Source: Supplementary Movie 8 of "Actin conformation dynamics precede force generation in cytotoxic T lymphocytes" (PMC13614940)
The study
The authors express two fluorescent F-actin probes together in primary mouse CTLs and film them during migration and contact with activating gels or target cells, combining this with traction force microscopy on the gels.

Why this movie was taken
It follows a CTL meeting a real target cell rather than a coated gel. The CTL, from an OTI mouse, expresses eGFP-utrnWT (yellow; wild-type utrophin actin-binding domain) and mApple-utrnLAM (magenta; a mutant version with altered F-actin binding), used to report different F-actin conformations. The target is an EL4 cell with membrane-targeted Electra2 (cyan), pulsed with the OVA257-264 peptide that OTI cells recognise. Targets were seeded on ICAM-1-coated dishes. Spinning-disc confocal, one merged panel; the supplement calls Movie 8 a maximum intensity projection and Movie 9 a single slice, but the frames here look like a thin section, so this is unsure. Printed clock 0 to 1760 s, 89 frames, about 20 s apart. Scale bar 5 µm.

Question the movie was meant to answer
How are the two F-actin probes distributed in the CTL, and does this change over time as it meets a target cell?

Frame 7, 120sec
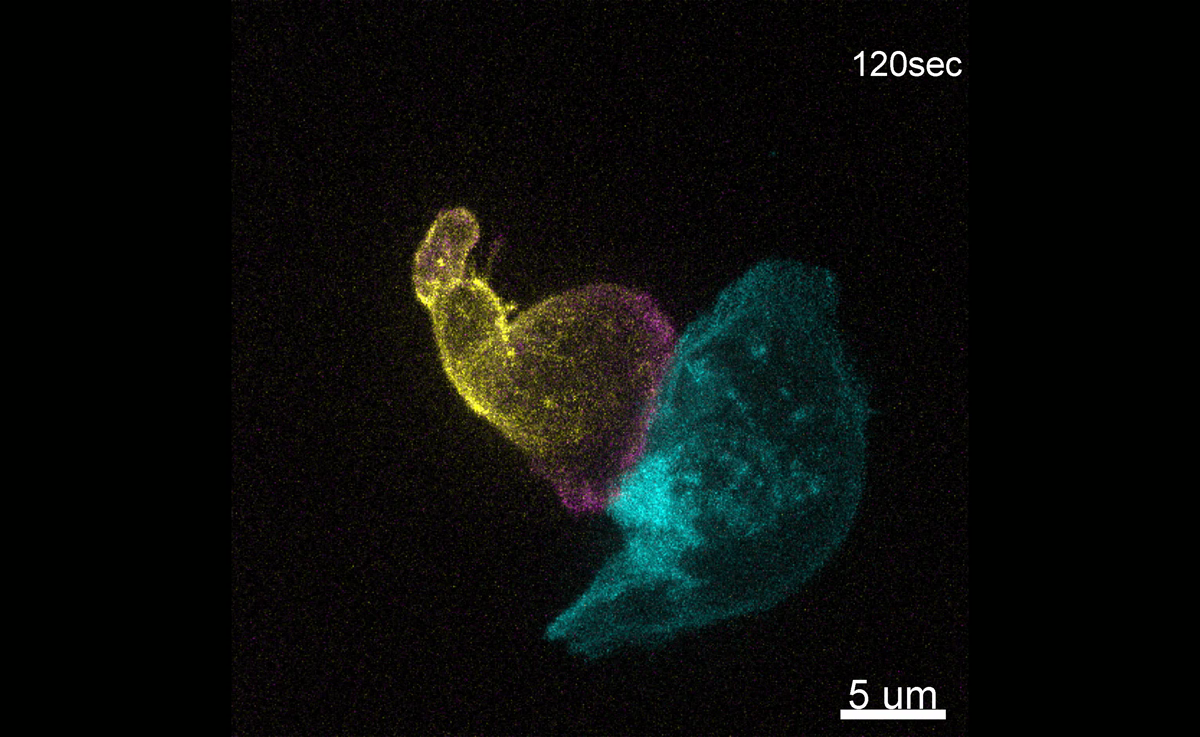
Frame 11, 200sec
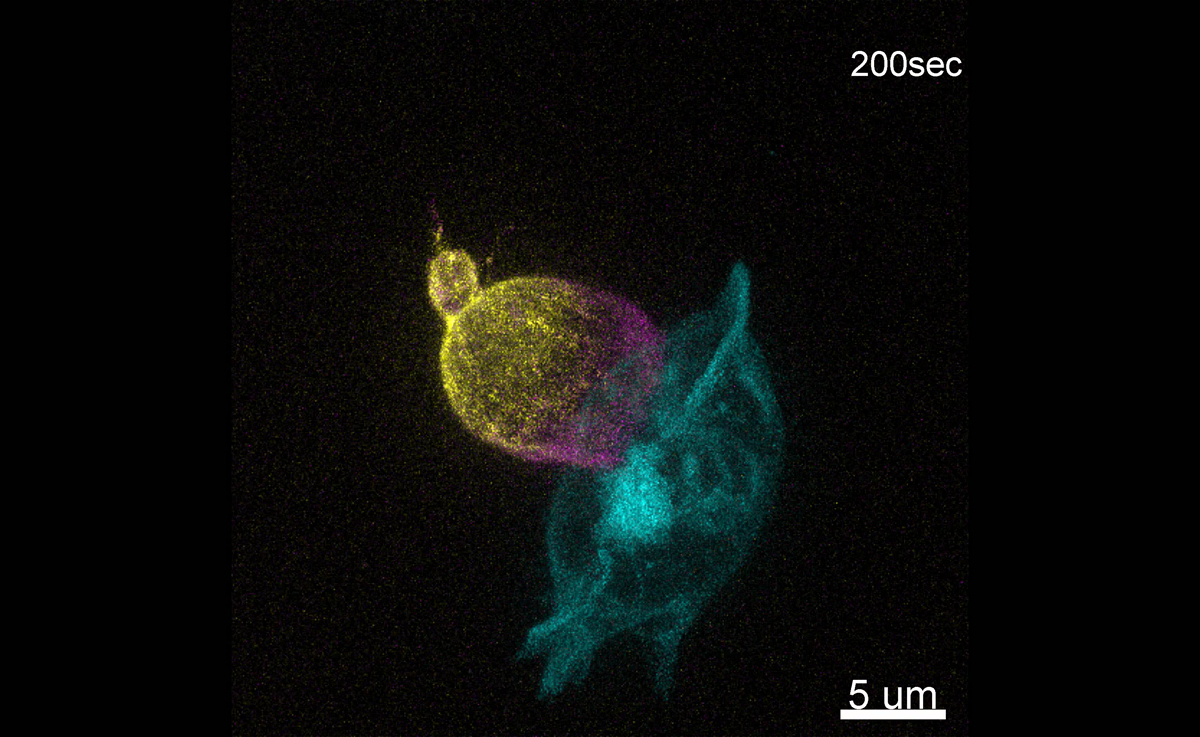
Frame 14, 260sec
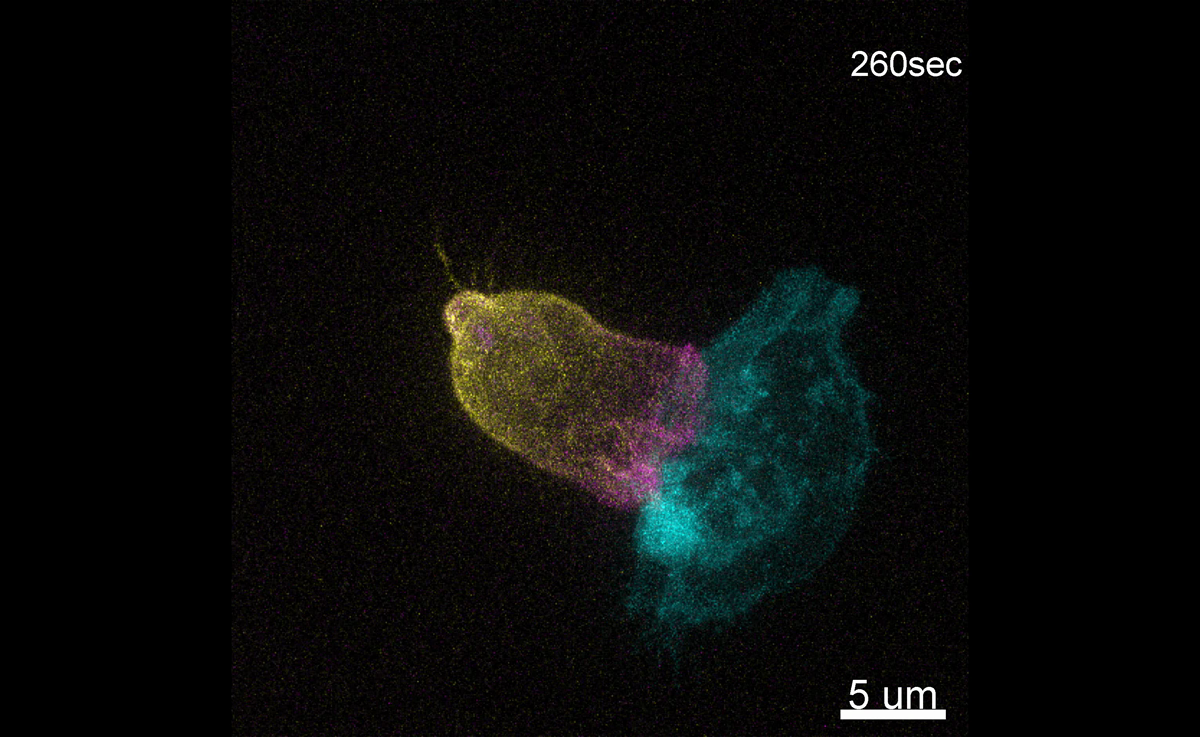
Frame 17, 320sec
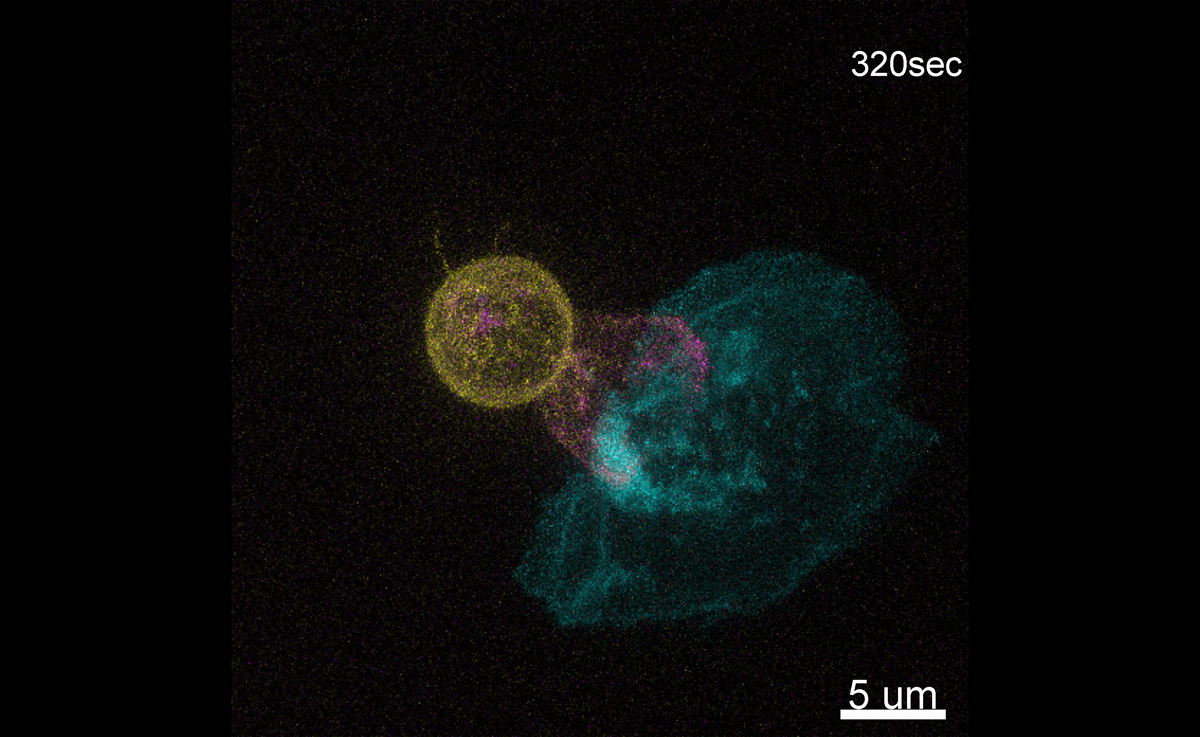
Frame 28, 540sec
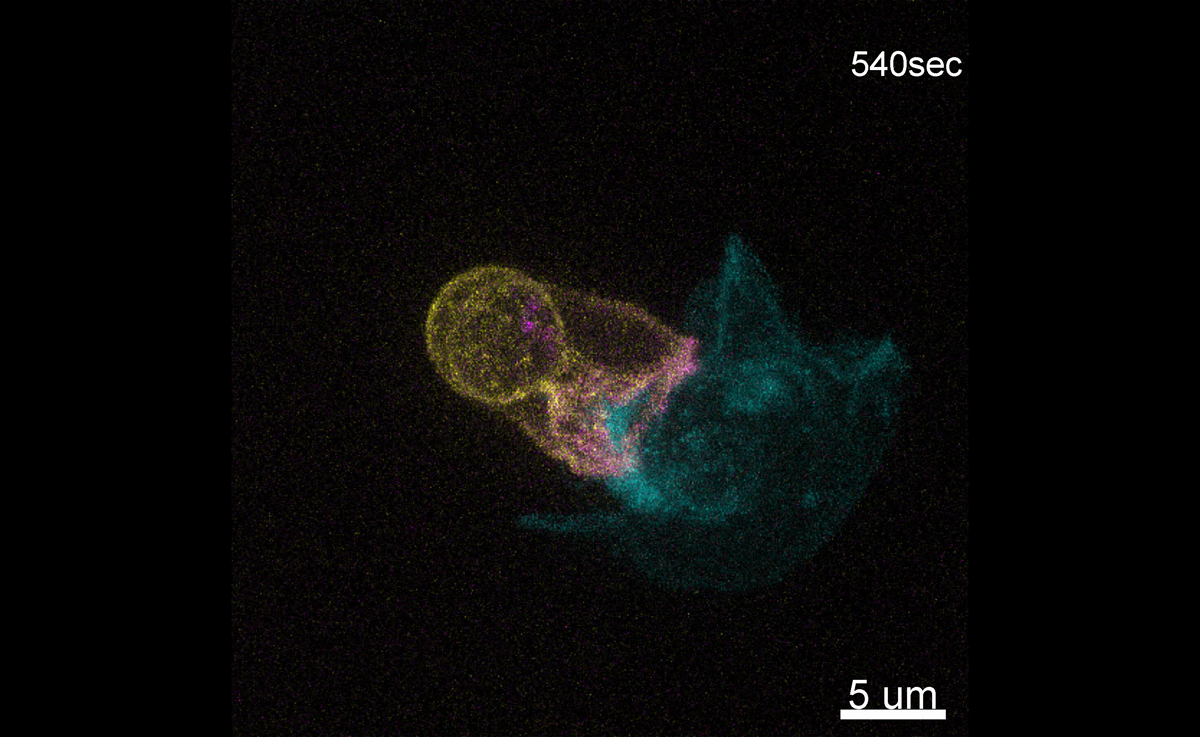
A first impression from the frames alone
UtrnWT enters the contact front in a fast, delayed step as the ring forms. Seen: the front is strongly utrnLAM-biased at 60-320 s, through first touch and arrest. By 340-400 s the same front has become a sharply outlined, folded structure carrying both probes, with utrnLAM bias left mainly at the lips. The change takes about 20-80 s, some 4-5 min after first contact. Gradual bleaching does not easily explain a change this fast, or one in which new utrnWT structure appears. Inference: contact does not convert the actin pattern at once. A later transition from spreading to a mature, perhaps loaded ring may expose or recruit the filament state that utrnWT prefers.

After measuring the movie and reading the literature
Killer cell's contact actin changes after a delay
In one filmed killer T cell gripping its target, one actin probe dominates the contact for about the first three to four minutes and then the second probe roughly doubles there, a delayed change that the source paper itself describes for this same cell.

First, the limits. This is one cell-cell conjugate, seen in two renderings, plus one gel synapse. No force, calcium or peptide-free control exists for the conjugate, so the cause of the change is untested, and the fast timing fails in two of the three movies measured.

A cytotoxic T cell meets its target with a lamellipodium that binds utrnLAM more than utrnWT. The first reader claimed that the front stays so well after contact and then gains utrnWT quickly at 340-400 s. The delay holds in 1 of 1 conjugate and 1 of 1 gel synapse; the speed holds in 1 of 2.

The cleanest test is Movie 9, an optical section of the same conjugate, which removes overlying rear cortex. At the interface utrnWT is 13.0 at 120-200 s, 15.3 at 220-320 s and 29.3 at 380-480 s, while utrnLAM goes 27.1, 28.9, 33.8. With the scale corrected, windows of 1, 2 and 3 µm all put the utrnWT rise at 332-335 s, lasting 50-51 s, and a sigmoid beats a line each time. The WT fraction takes 91-131 s. Both lips rise at about 340-360 s, but one in 30 s and the other in 173 s.

Against a step: in the projection utrnWT intensity fits a line as well, the fraction takes 160 s, and another front region drifts from 260-280 s onward. utrnLAM rises too, so part of the visible switch is denser actin. The gel synapse takes about 290-320 s. A lip-bounded contact is present by 240-260 s, so the change follows ring formation.

Bleaching is a poor explanation, since utrnWT is gained locally while total utrnLAM holds steady. Rear cortex cannot be the sole cause given the slice. Axial drift may sharpen the slice result, as slice rear utrnWT falls where the projection's does not. Migrating cells without antigen keep utrnLAM-rich fronts while in view, a short, weak control.

The source paper reports this for this movie: utrnLAM dominates for ~200 s, then utrnWT binding increases, with plots in Fig. 5b-d that I could not view, and 15 conjugates cited. Its t=0 appears to be clock ~140 s, so 200 s is about frame 18. Supplementary Fig. 3f shows the same order on gel. Earlier work described actin accumulation, clearance and recovery at CTL synapses.

Delayed maturation is supported; a loaded ring exposing a utrnWT-preferred state is untested, and on gels force wanes as utrnWT takes over. What remains new is at most a switch duration from one cell.

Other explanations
1) Rear cortex tilted or overlaid in the projection. AGAINST: the rise is present and sharper in the single slice, at all windows and both lips. FOR: in the projection the cell necks and tilts at 300-400 s. About 5% as sole cause; may shape Movie 8's look.
2) Unequal bleaching. AGAINST: the change is a local gain in utrnWT; total utrnLAM is stable (Movie 8 11.4 -> 11.6; Movie 9 7.8 -> 8.0), Movie 8 total utrnWT falls (20.2 -> 17.7), and the rear WT fraction falls (0.77 -> 0.72) while the front rises. The authors say bleaching does not change the ratio much, citing Supplementary Fig. 1, but that figure's caption lists no bleaching panel. About 2%.
3) Denser F-actin raising both probes. FOR: utrnLAM rises. AGAINST: the fraction also moves, 0.35 -> 0.46. Contributes; about 5% alone.
4) Axial drift altering what the slice samples. FOR: slice rear utrnWT drops 45 -> 27 at 320-400 s, which the projection does not show (34.6 -> 38.3). AGAINST: projection fraction has a similar midpoint (330 s). About 5% as sole cause; could well sharpen the step.
5) Ordinary front-bias fluctuation, as in migrating Movie 1 (LAM-pole fraction 0.19-0.32 with the front in view). AGAINST: here the change lasts. About 3%.

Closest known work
Nearest: PMC13614940 (opened, source): same cell, probes and delay, reported and plotted. Left over: only a fitted transition duration in one cell.
PMC7688639 (opened in part): origin of utrnLAM and its leading-edge bias versus utrnWT; no synapse in the passages read.
PMC4448150 (opened in part): OT-I CTLs on targets; actin-rich first contact, clearance within 1 min, recovery after secretion/by 15 min; no conformation probes.
PMC7890359 (opened in part): review stating that F-actin recovery ends secretion (cites PMC5559056, which could not be opened).
PMC5560663 (search abstract only): actomyosin arcs in OT1 CD8 T cells; possible identity of the later network, untested.

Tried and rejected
Leading-2.5-µm ROI in Movie 8: a drift starting by 260-280 s; it moves with cell shape and at times loses the front (820-860 s), kept only as a contrary check. Movie 9 interface window fails after 580 s (segmentation lost the contact), so later times unused. Scale error in the Movie 9 window found and re-run with the right scale; result unchanged. Rear-to-front transfer of utrnWT: suggested by the slice, not by the projection, rejected. Movie 1 after about frame 16 ignored because the front leaves the field.

